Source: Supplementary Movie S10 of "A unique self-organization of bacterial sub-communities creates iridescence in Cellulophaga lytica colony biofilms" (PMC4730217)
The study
The authors look for the physical cause of the angle-dependent colours (iridescence) of colony biofilms of the marine bacterium Cellulophaga lytica, using microscopy, image analysis, spectrophotometry and optical modelling. They compare strains and media that give iridescent or non-iridescent colonies.

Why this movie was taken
It belongs to a set filming cells under iridescent and non-iridescent conditions. This one shows strain CIP 103822 on cytophaga (CYT) agar, a negative control whose colonies are non-iridescent on all media tested. A 1 cm block of colony on agar was cut, inverted on a coverslip and filmed by phase contrast with a 100x oil objective. There is no fluorescent marker; grey levels are phase contrast only. Single panel, no printed clock or scale bar. The supplement states 40 s, one photo every 3 s, but the file has 40 frames, so the real frame interval is unsure.

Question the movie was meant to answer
How are the cells of this strain arranged in the colony, and what movement, if any, do they show?

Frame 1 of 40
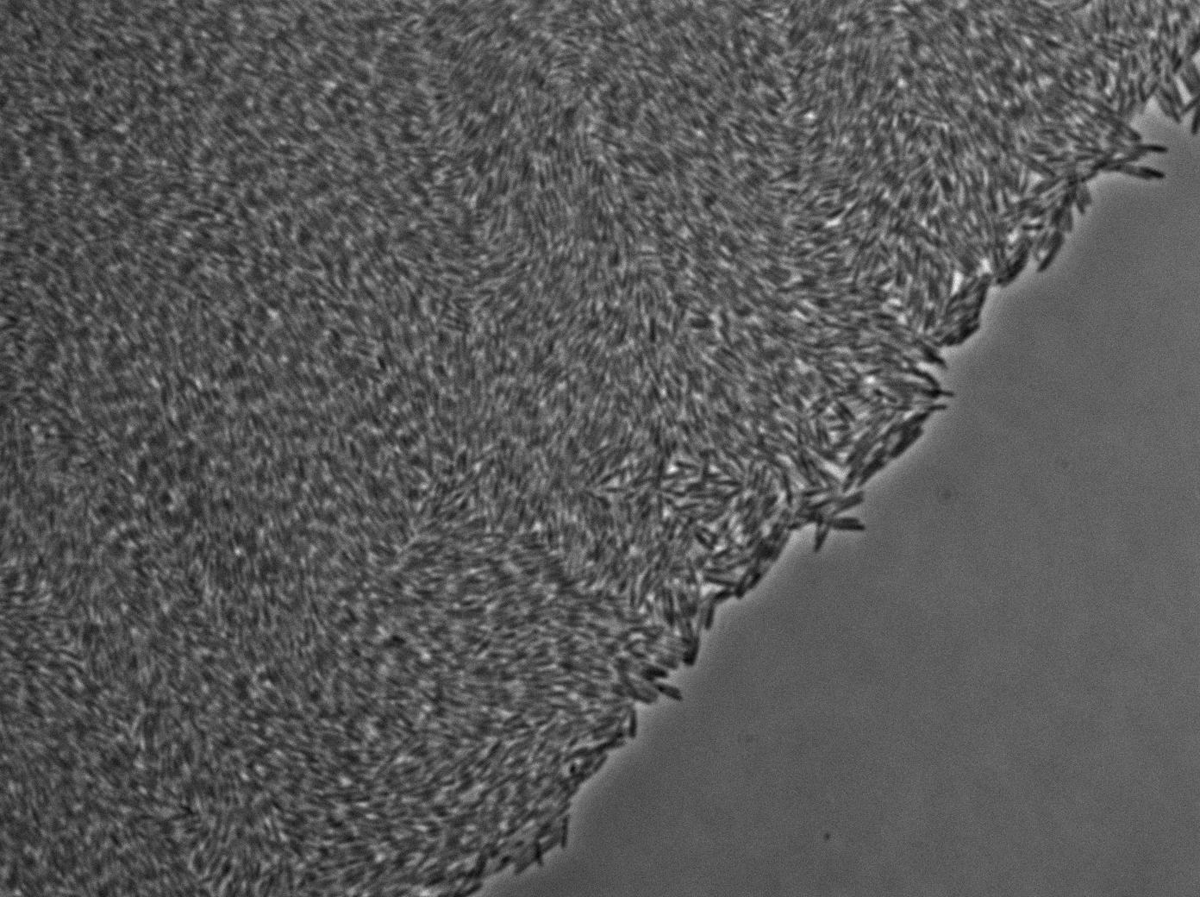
The colony margin of *Cellulophaga lytica* CIP 103822 is a crowd of rod-shaped bacteria pressed together on agar, dark in phase contrast because they are denser than their surroundings. Relatives such as *Flavobacterium johnsoniae* have no flagella and glide by driving surface adhesins along the cell with a motor powered by the proton gradient; whether this strain glides here is something the movie can test. Iridescent colour needs repeating order at about the wavelength of light, so this non-iridescent control asks what packing and movement look like when colour is absent.

The rods lie mostly flat and side by side in small patches, each with its own direction, and neighbouring patches meet at abrupt angles. Growth and mutual pushing in a crowd of stiff rods could produce such short-range alignment, as could gliding. The frame shows no lattice shared across the colony, though stacked cells blur the interior and could hide vertical order. Toward the margin the cells thin out, with small gaps between them. Many edge rods lie along the boundary in bundles, while a few point outward, still touching the others. No separate cells lie on the agar ahead, so there is no sign of scouts leaving the colony, but one frame cannot show whether the cells are moving.

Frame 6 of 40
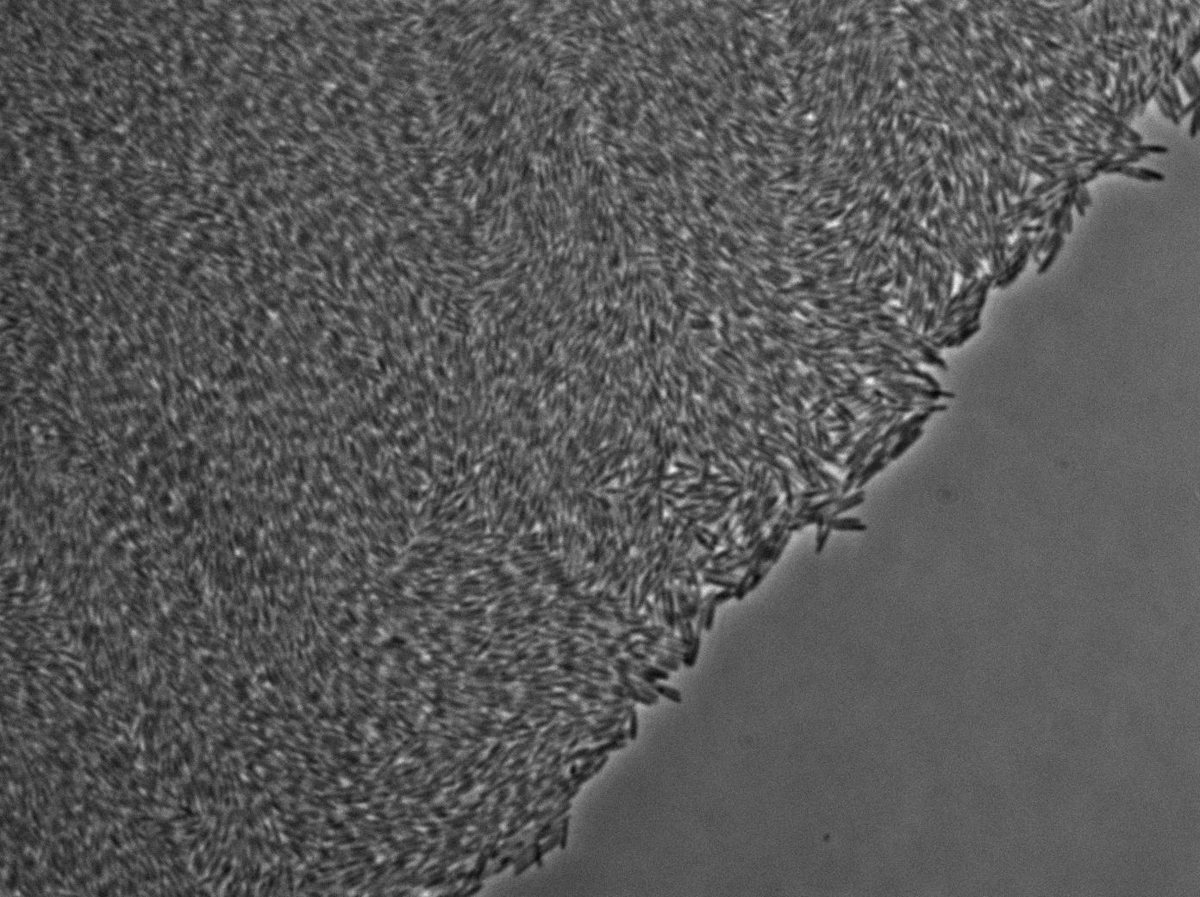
The margin cells are holding their places: the outward-pointing rods, the bundles lying along the boundary and the small gaps behind them keep the same positions and angles through all the frames, and no cell enters the bare agar. This is a first sign that the strain is not gliding here. *F. johnsoniae* glides at roughly 1 to 2 µm per second on glass, so a cell moving like that would shift by a cell length or more over these frames, whether they are 1 s or 3 s apart. Growth is far too slow to show in this time.

Even the rods with a free end do not visibly swing, so adhesion, matrix or a thin liquid film probably pins them. The strain may lack active gliding, or crowding, the coverslip or low oxygen beneath it may have stopped it; the frames cannot separate these. In the blurred, stacked interior the patches keep their directions, but small movements of single cells could be missed.

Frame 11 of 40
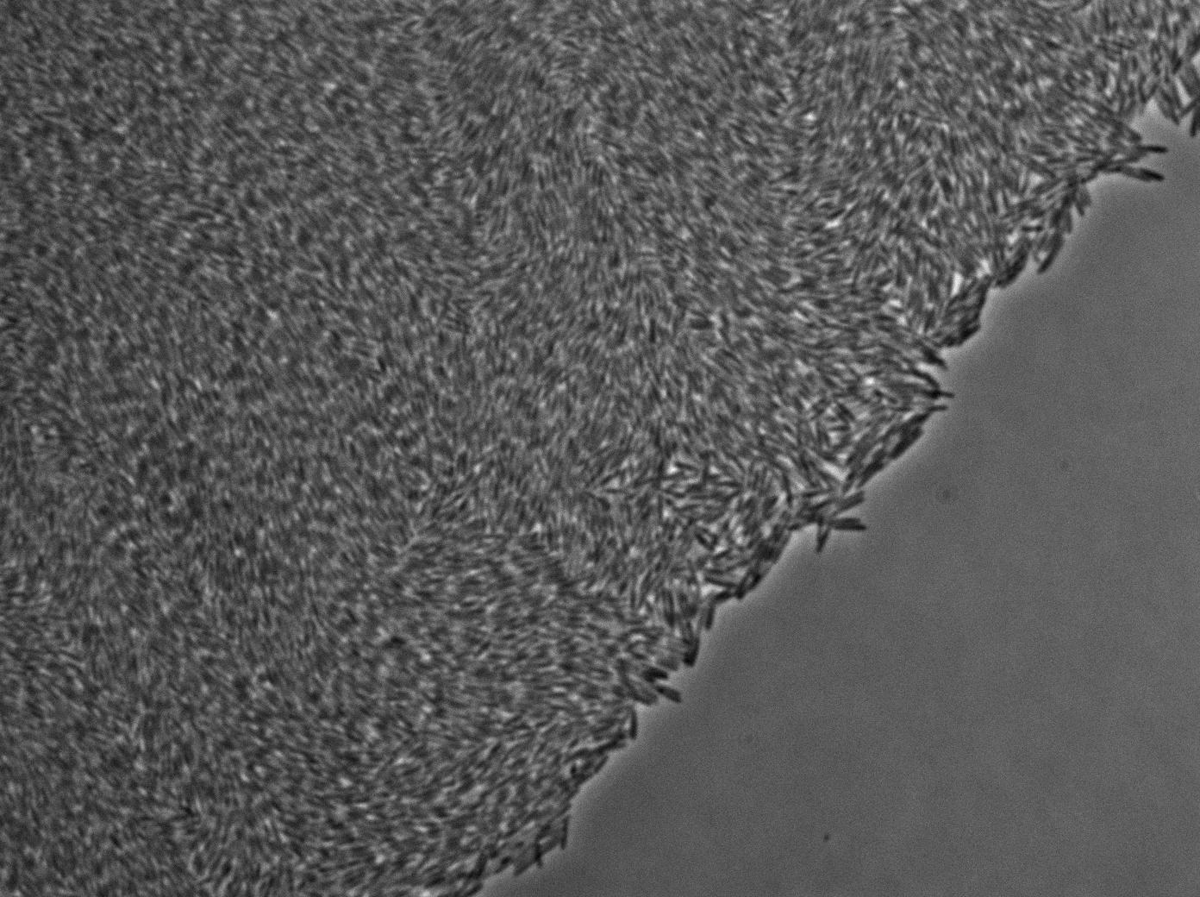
The colony stays locked in place: edge rods keep their positions and angles, including the pair crossing just outside the margin, and the gaps behind them neither open nor fill. Ten frame intervals have now passed since the start, about 10 to 30 s if the frames are evenly spaced, and the whole colony has shifted by only about a seventh of a rod width. *C. lytica* rods are 0.3 to 0.4 µm wide (PMC3111997), so any movement averages below about 0.01 µm per second, more than a hundred times slower than *F. johnsoniae* gliding.

Gliding cells of related species pause and reverse, but each on its own schedule, so a pause shared by every visible edge cell is unlikely unless something stops them all. The patches also keep their boundaries, with no streaming between them. The patchwork alignment is therefore not being reshuffled on this timescale; it was probably set earlier by growth and pushing, though past gliding remains possible.

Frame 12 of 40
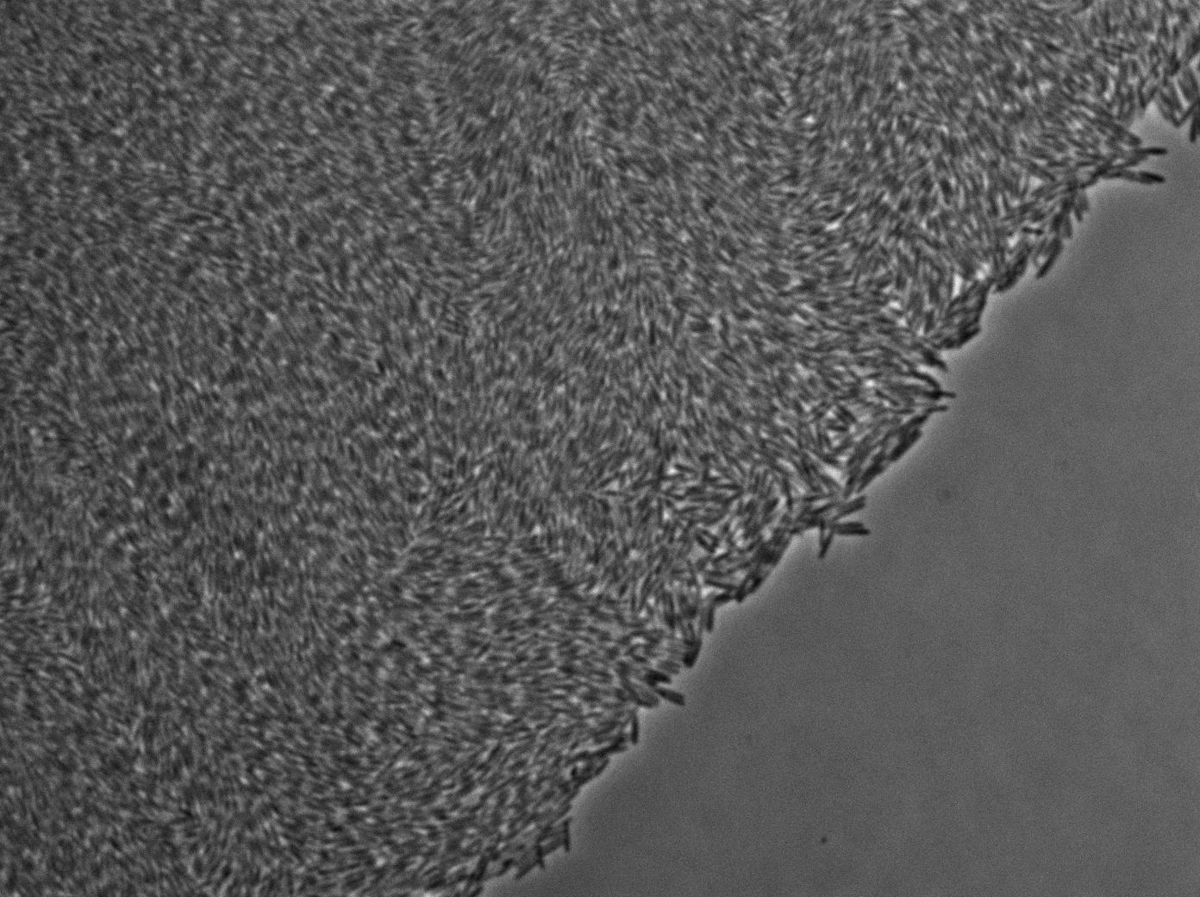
The whole colony shifts in this one interval, by a third to half of a rod width, after standing still for the previous nine. Interior patches, bundles and outward-pointing rods along the entire margin all take part, and a speck on the bare agar moves too. No cell advances along its own axis or overtakes its neighbours, so this is not gliding. Stage drift or settling of the inverted agar block is the likely cause, and a longer wait between these two photos would make it look sudden.

The movement is not quite rigid. The agar and its speck also slip along the margin relative to the edge cells, by a little under half a rod width, while deep interior cells lag part of the way with the agar. The layer therefore probably shears slightly between coverslip and agar. Several rods with free ends tilt in the same rotational sense by about 3 to 6 degrees, most clearly one that juts outward near the far end of the boundary bundles, whereas the downward crossing rod keeps its angle. Patches and gaps are unchanged, so the alignment is not being reorganised.

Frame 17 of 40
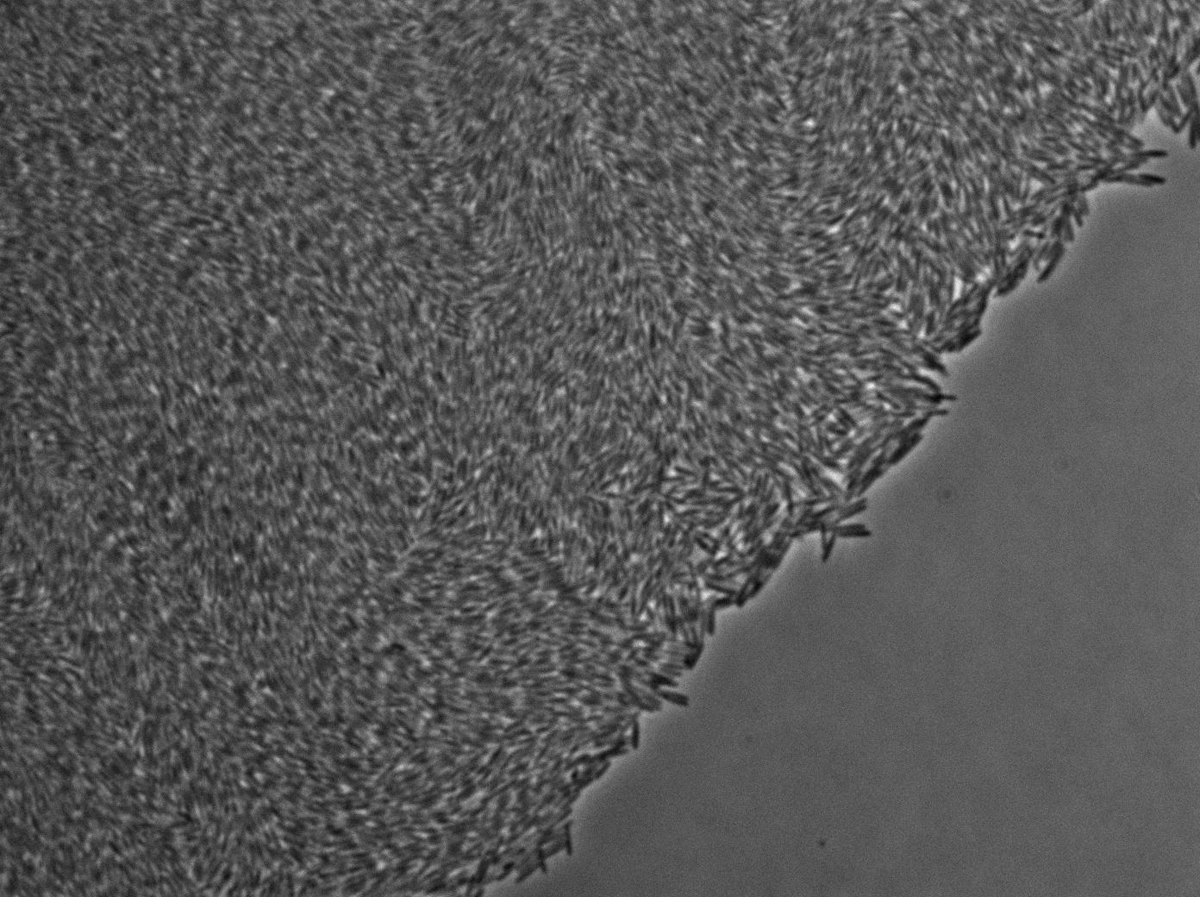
The colony remains jammed at its margin while the whole sheet drifts slowly together. Over these five intervals edge, interior and bare agar all move by about half a rod width in the same direction, so pressure from cells behind is not needed to explain it; drift or settling of the agar block is simpler. The agar again slips along the margin relative to the edge cells, by about a third of a rod width.

Rods with free ends keep tilting in one shared sense while their bases stay in contact with neighbours. The lower of the two rods at the far end of the margin turns by about 4 degrees, and two other outward-pointing rods by about 6. Such a coordinated turn suggests a common pull, perhaps from the liquid film or the slipping agar, although the frames cannot identify it.

The gap behind the boundary bundle and the fan of rods beside it keep their shape, so neighbours are not exchanging places. After 16 intervals no resolvable edge cell has travelled its own length or left the group. That strengthens the case against sustained gliding here, but not against an ability to glide elsewhere.

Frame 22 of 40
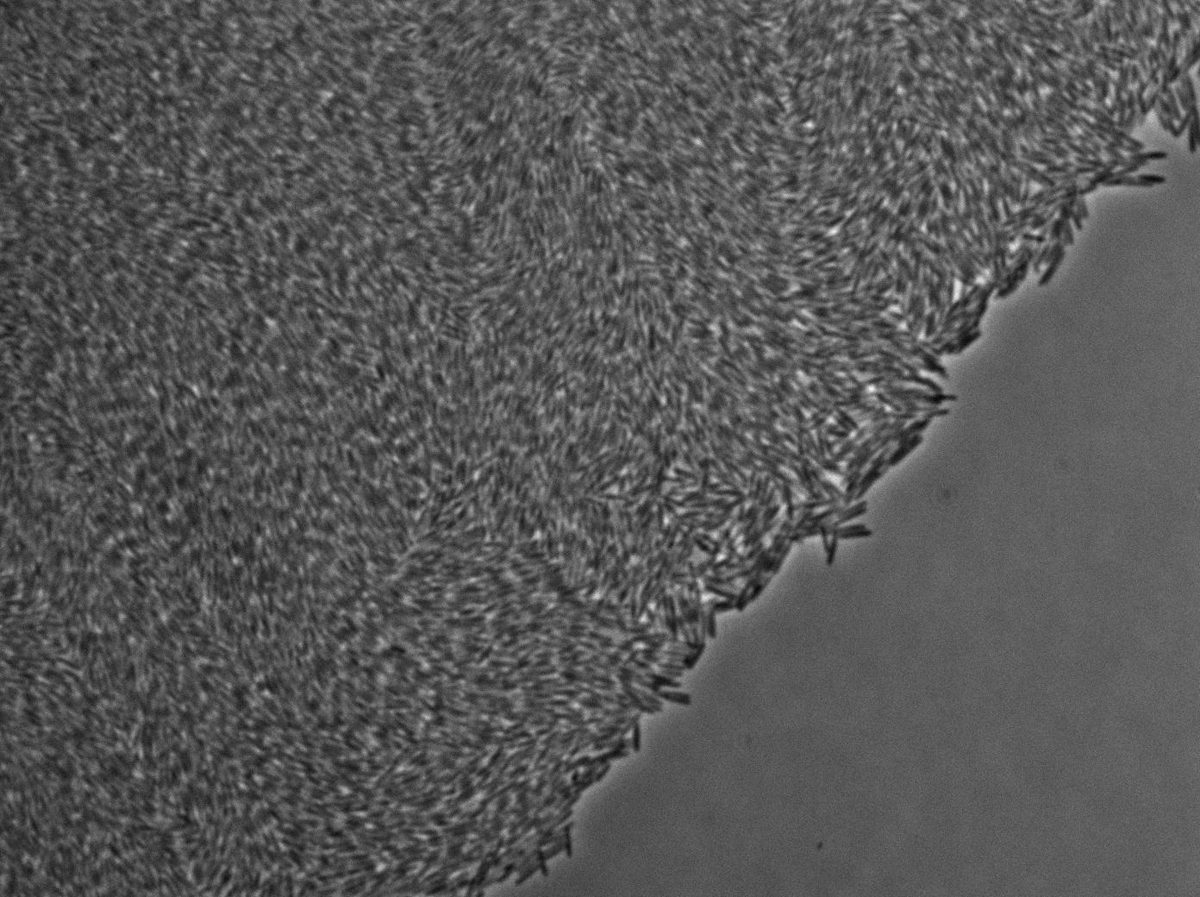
The colony stays jammed through this interval too, but its free-ended margin rods tilt together. The downward crossing rod swings furthest, by about 10 degrees. The two outward rods beside it, both rods at the far end of the margin and a rod at the opposite stretch turn by about 5 or 6 degrees, all in the same rotational sense. The cells packed behind them keep their directions.

A turn shared by rods lying far apart is hard to explain by thermal jostling or a nudge at one attached end. A common force is more likely: the agar continues to slip along the margin, and a shearing liquid film or a changing film edge could turn loosely held tips. Weak adhesin activity remains possible, though it would have to act alike in separate cells. None of the rods makes a clear advance along its own axis as a glider would.

The sheet also drifts by a further third to half of a rod width as one body. No resolvable edge cell glides out, swaps neighbours or leaves the group, and the gaps behind the boundary bundle keep their shape. After 21 intervals the disordered patches remain. This still cannot tell a strain unable to glide from one stopped by crowding or mounting.

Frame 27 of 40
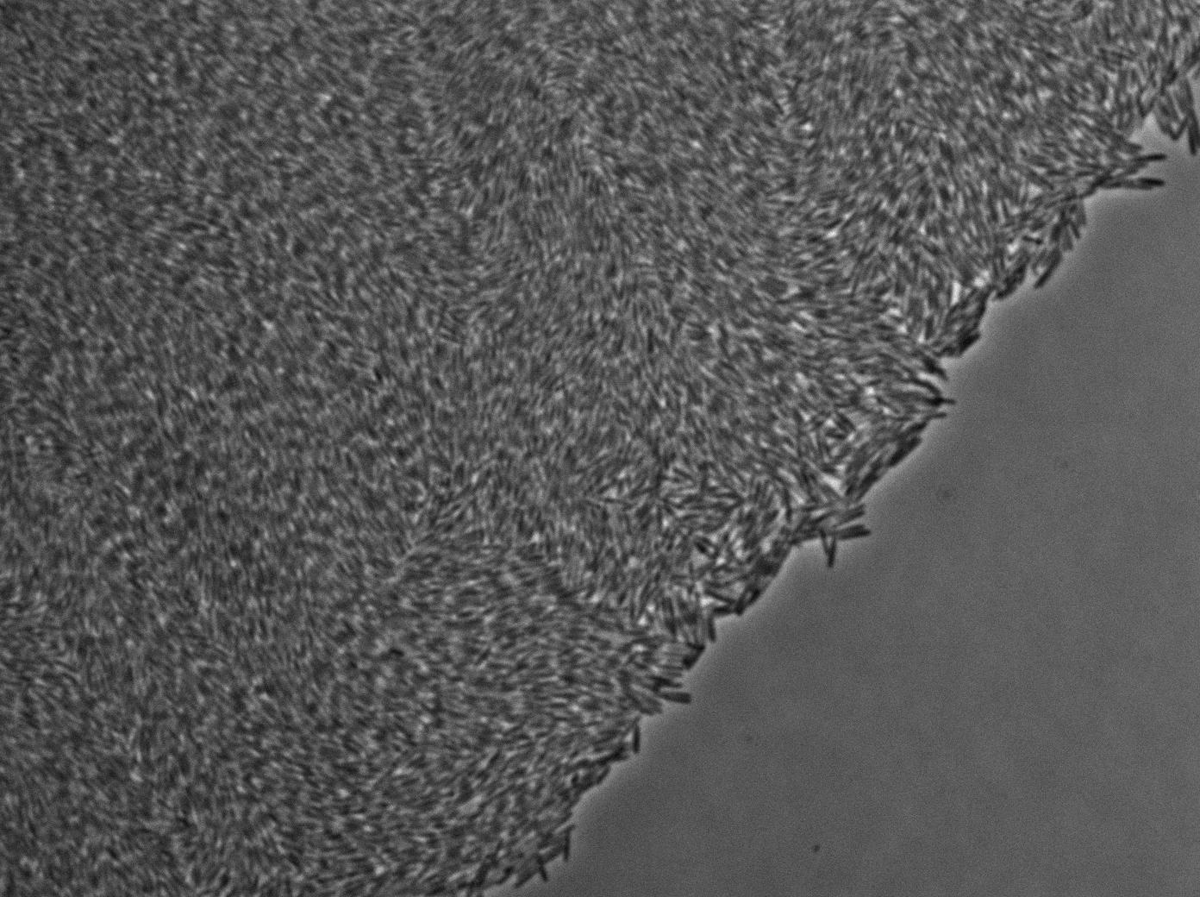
The colony is still jammed, but one of its margin rods has let go of a strained position. The rod jutting from the pointed cluster between two boundary bundles had tilted slowly with the other free-ended rods; in the last interval it swings back abruptly, by about 13 degrees, past its angle in the preceding frames. Its base stays in the cluster. A slow tilt followed by a sudden return resembles stick and slip, in which a loosely held cell is turned until a contact gives way. This is probably passive, since a gliding cell would advance along its axis.

The crossing rods meanwhile continue their slow tilt, the downward one by about 4 degrees and its outward neighbours by about 7, while the lower rod at the far end holds its angle.

The sheet has now drifted by nearly two rod widths since the start, edge and interior together, so this shared displacement says little about the cells' own motion. Relative to their neighbours no resolvable edge cell has travelled its length in 26 intervals, and brief gliding pauses become a still weaker explanation. The interior patches keep their directions, although slight jostling of single cells cannot be excluded.

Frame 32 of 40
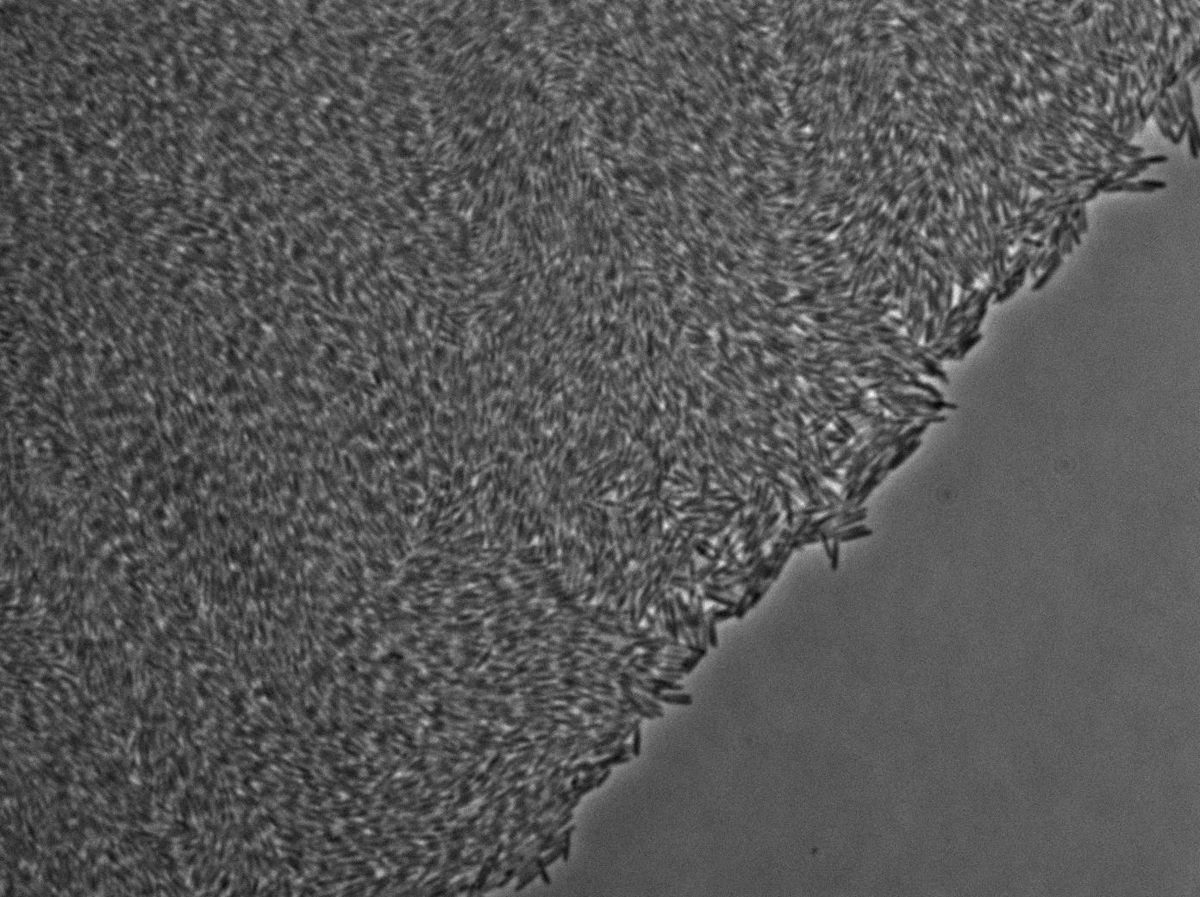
The colony remains jammed, with no edge cell gliding out or exchanging neighbours. The whole field moves about half a rod width further in these five intervals, edge and interior alike, as expected from continued drift or settling. The bare agar still slips along the margin relative to the edge cells by about a third of a rod width.

Among free-ended rods the two behaviours now differ. The crossing rods go on tilting slowly in the original sense, the downward one and its outward neighbours by about 5 degrees each. The rod of the pointed cluster, which had just swung back, turns a few degrees further in the returning direction. The lower rod at the far end holds still. Each rod is therefore held by its own contacts, and the release of one does not spread to the others.

One cell elongates imperceptibly in this time, but small elongations summed across many cells could help to spread the sheet over the agar. That is only a guess, and settling explains the movement as well. The gaps and patches persist, so the disordered packing is not being actively reworked.

